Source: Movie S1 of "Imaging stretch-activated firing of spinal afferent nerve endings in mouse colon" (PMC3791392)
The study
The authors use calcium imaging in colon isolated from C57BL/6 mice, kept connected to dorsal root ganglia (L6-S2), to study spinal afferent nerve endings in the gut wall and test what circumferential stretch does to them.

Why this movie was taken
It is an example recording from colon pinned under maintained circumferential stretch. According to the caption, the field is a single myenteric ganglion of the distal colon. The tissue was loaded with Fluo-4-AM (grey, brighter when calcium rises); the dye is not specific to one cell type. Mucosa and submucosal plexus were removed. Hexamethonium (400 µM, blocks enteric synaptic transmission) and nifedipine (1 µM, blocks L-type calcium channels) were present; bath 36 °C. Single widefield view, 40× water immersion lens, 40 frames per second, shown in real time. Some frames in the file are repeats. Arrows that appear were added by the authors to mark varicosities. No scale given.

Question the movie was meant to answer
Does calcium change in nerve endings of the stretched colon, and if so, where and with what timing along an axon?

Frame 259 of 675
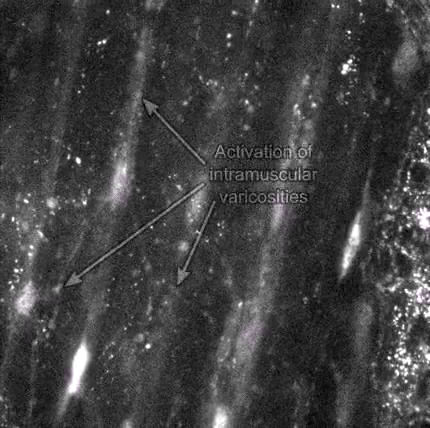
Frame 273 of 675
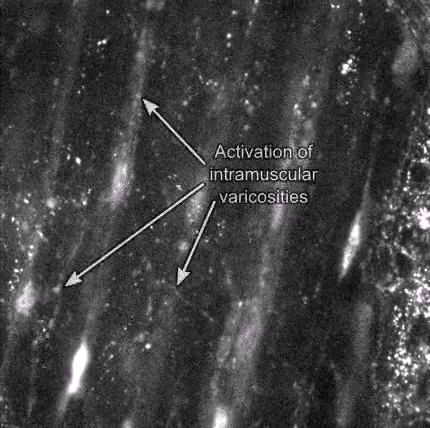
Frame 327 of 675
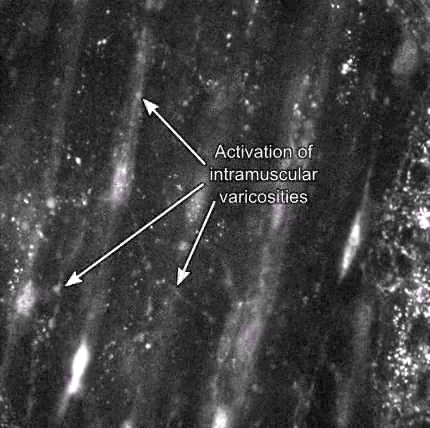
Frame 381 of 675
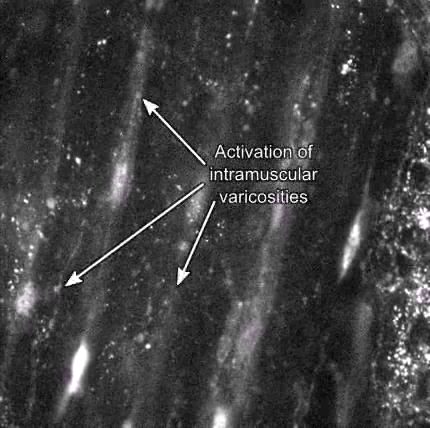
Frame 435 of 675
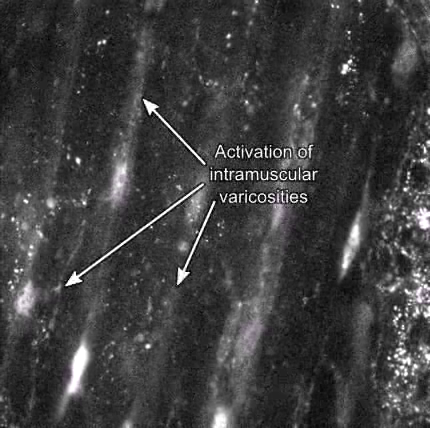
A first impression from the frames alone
One branched axon discharges as a unit: varicosities on separate branches gain calcium in the same sampled interval at every event. Seen: in five episodes (around frames 217-219, 257-273, 317-335, 443-451 and 547-571) the three marked sites and beads between them rise together, each step within roughly 50-100 ms nominal, and fall together over hundreds of milliseconds. Established: a spike crosses such a field far faster than 25 ms, and calcium enters through non-L-type channels with nifedipine present. Inference: action potentials invade the whole tree, so no ending stays private. The spike could start in any ending, or reach the field antidromically from the attached nerve or ganglion, and this frame rate cannot tell. This answers the movie's question about timing, but not where transduction happens.

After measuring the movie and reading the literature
Branches of one gut nerve ending fire together
In stretched mouse colon, calcium rose together in three joined branches of a nerve ending at each of ten steps, which its discoverers already reported and which a nerve impulse sweeping through the ending would produce.

What cannot be tested comes first. This recording has no tetrodotoxin, no voltage signal and no nerve cut, so it cannot show the cause of the synchrony, only the synchrony.

Nerve endings that sense stretch in the gut branch widely, and it matters whether branches act alone or together. The first reader said together. The pixels agree for what I could count. Correlation from any marked site draws the same beaded tree. Calcium climbs in ten steps within the reader's five episodes. Three branches that visibly join rise in 30 of 30 branch-by-step tests; with five further strands it is 78 of 80, against 9% of off-fibre patches. At six better-isolated steps the joined branches peaked in the same 50 ms sample in 16 of 18 tests and within one sample in all. Whole-trace lags are below about 0.2 sample, and an imposed half-sample delay was recovered.

Some results went the other way. The dimmest strand missed two steps. Overlapping steps at 325 and 331 gave two-sample disagreements that I cannot resolve. Single beads passed in only 52/70, 58/90 and 54/60 tests, and the window at the middle arrow is noisy alone. Strands not joined in view have looser lags. The calcium falls more slowly than the paper's averages, unexplained.

The companion movie is a useful control. Beads picked at one event of the first axon rose at its three other events in 25, 23 and 25 of 25, but in 1 of 25 when the second axon fired. Synchrony belongs to an axon, not the field.

The likely cause is a nerve impulse or short train invading the tree. That is inferred, with support from the paper's other recordings, where tetrodotoxin, cobalt, gadolinium and sodium replacement abolished such transients. Two parts of the reader's account should be narrowed. Calcium entry alone is not sufficient, since disturbing internal stores also abolished the signal. And 'no ending stays private' goes beyond the data, because local generator potentials are not visible. Where the impulse starts is unknown.

None of this is new. The abstract states it, Figures 3 and 8 plot it, and Figure 9 proposes the same cause. Only the lag bounds and counts are added. The captions of the two movies look swapped, so this is most likely circular muscle. Real, repeated in the one other movie, and already published; scored low.

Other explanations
1) Motion, focus, lighting or compression artefact, under 2%: off-fibre patches and bright cells do not step; two axons in Movie 2 step at different times. 2) Muscle movement or calcium driving the fibres, about 2%: no step in cells; nifedipine present; TTX block in the paper. 3) Several axons co-firing: about 5% for the joined tree, about 15% for unjoined strands. For: unproved junctions and looser lags. Against: 48/50 tests in these five groups at z>2; axons in Movie 2 were independent. 4) Regenerative store-driven calcium wave along the axon, about 2%. For: CPA sensitivity. Against: no graded delay; wave speeds are from general knowledge. 5) Not a spinal afferent, about 15%, separate from the synchrony: the paper verified origin by root stimulation in only 38% and does not say so for this field.

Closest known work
PMC3791392 (opened, source): same result, same proposed cause, and the TTX test the reader asked for. Left as new here: only numerical bounds on lag between joined branches and a step count. PMC7825137 (passages opened, review): reports Goldstein 2019, where TRPV1 signal spreads passively about 25-30 um in corneal terminals before sodium channels contribute; bears on spike origin, differs in organ, stimulus and method; original not opened. PMC7845021 (passages opened): antidromic spikes recorded electrically in meningeal afferents; bears on direction only, no branch imaging. PMC6288476 (one word search, no match). PMC4226564 (abstract opening in search only): anatomy of colonic afferent endings.

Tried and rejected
Reproducible delay between branches: none over the whole trace; +/-2 sample picks occur only in the 325/331 train. Private branch steps: one candidate, lost after subtracting the shared trace. First event table merged 325 and 331; redone. Branch failure by one-pattern fit: small excess, mostly one step during overlay fade, not pursued. Movie 2: two neighbouring spots near (350,112) and (355,99) rose at event 97 only (7.7 and 4.6 grey levels), within a diffuse patch in the difference image rather than a beaded strand, so they look like another structure but were not identified. Movie 2 first masks were partly chosen from the events being tested; redone with held-out events. Decay: half-fall about 18-20 file frames, about 0.5 s at nominal 40 fps, longer than the paper's intramuscular mean of 108 ms and than points in Fig 7C, all below about 200 ms. This is an unexplained mismatch; trains, playback rate or video smoothing could cause it. Smoothing could also blunt small lags.

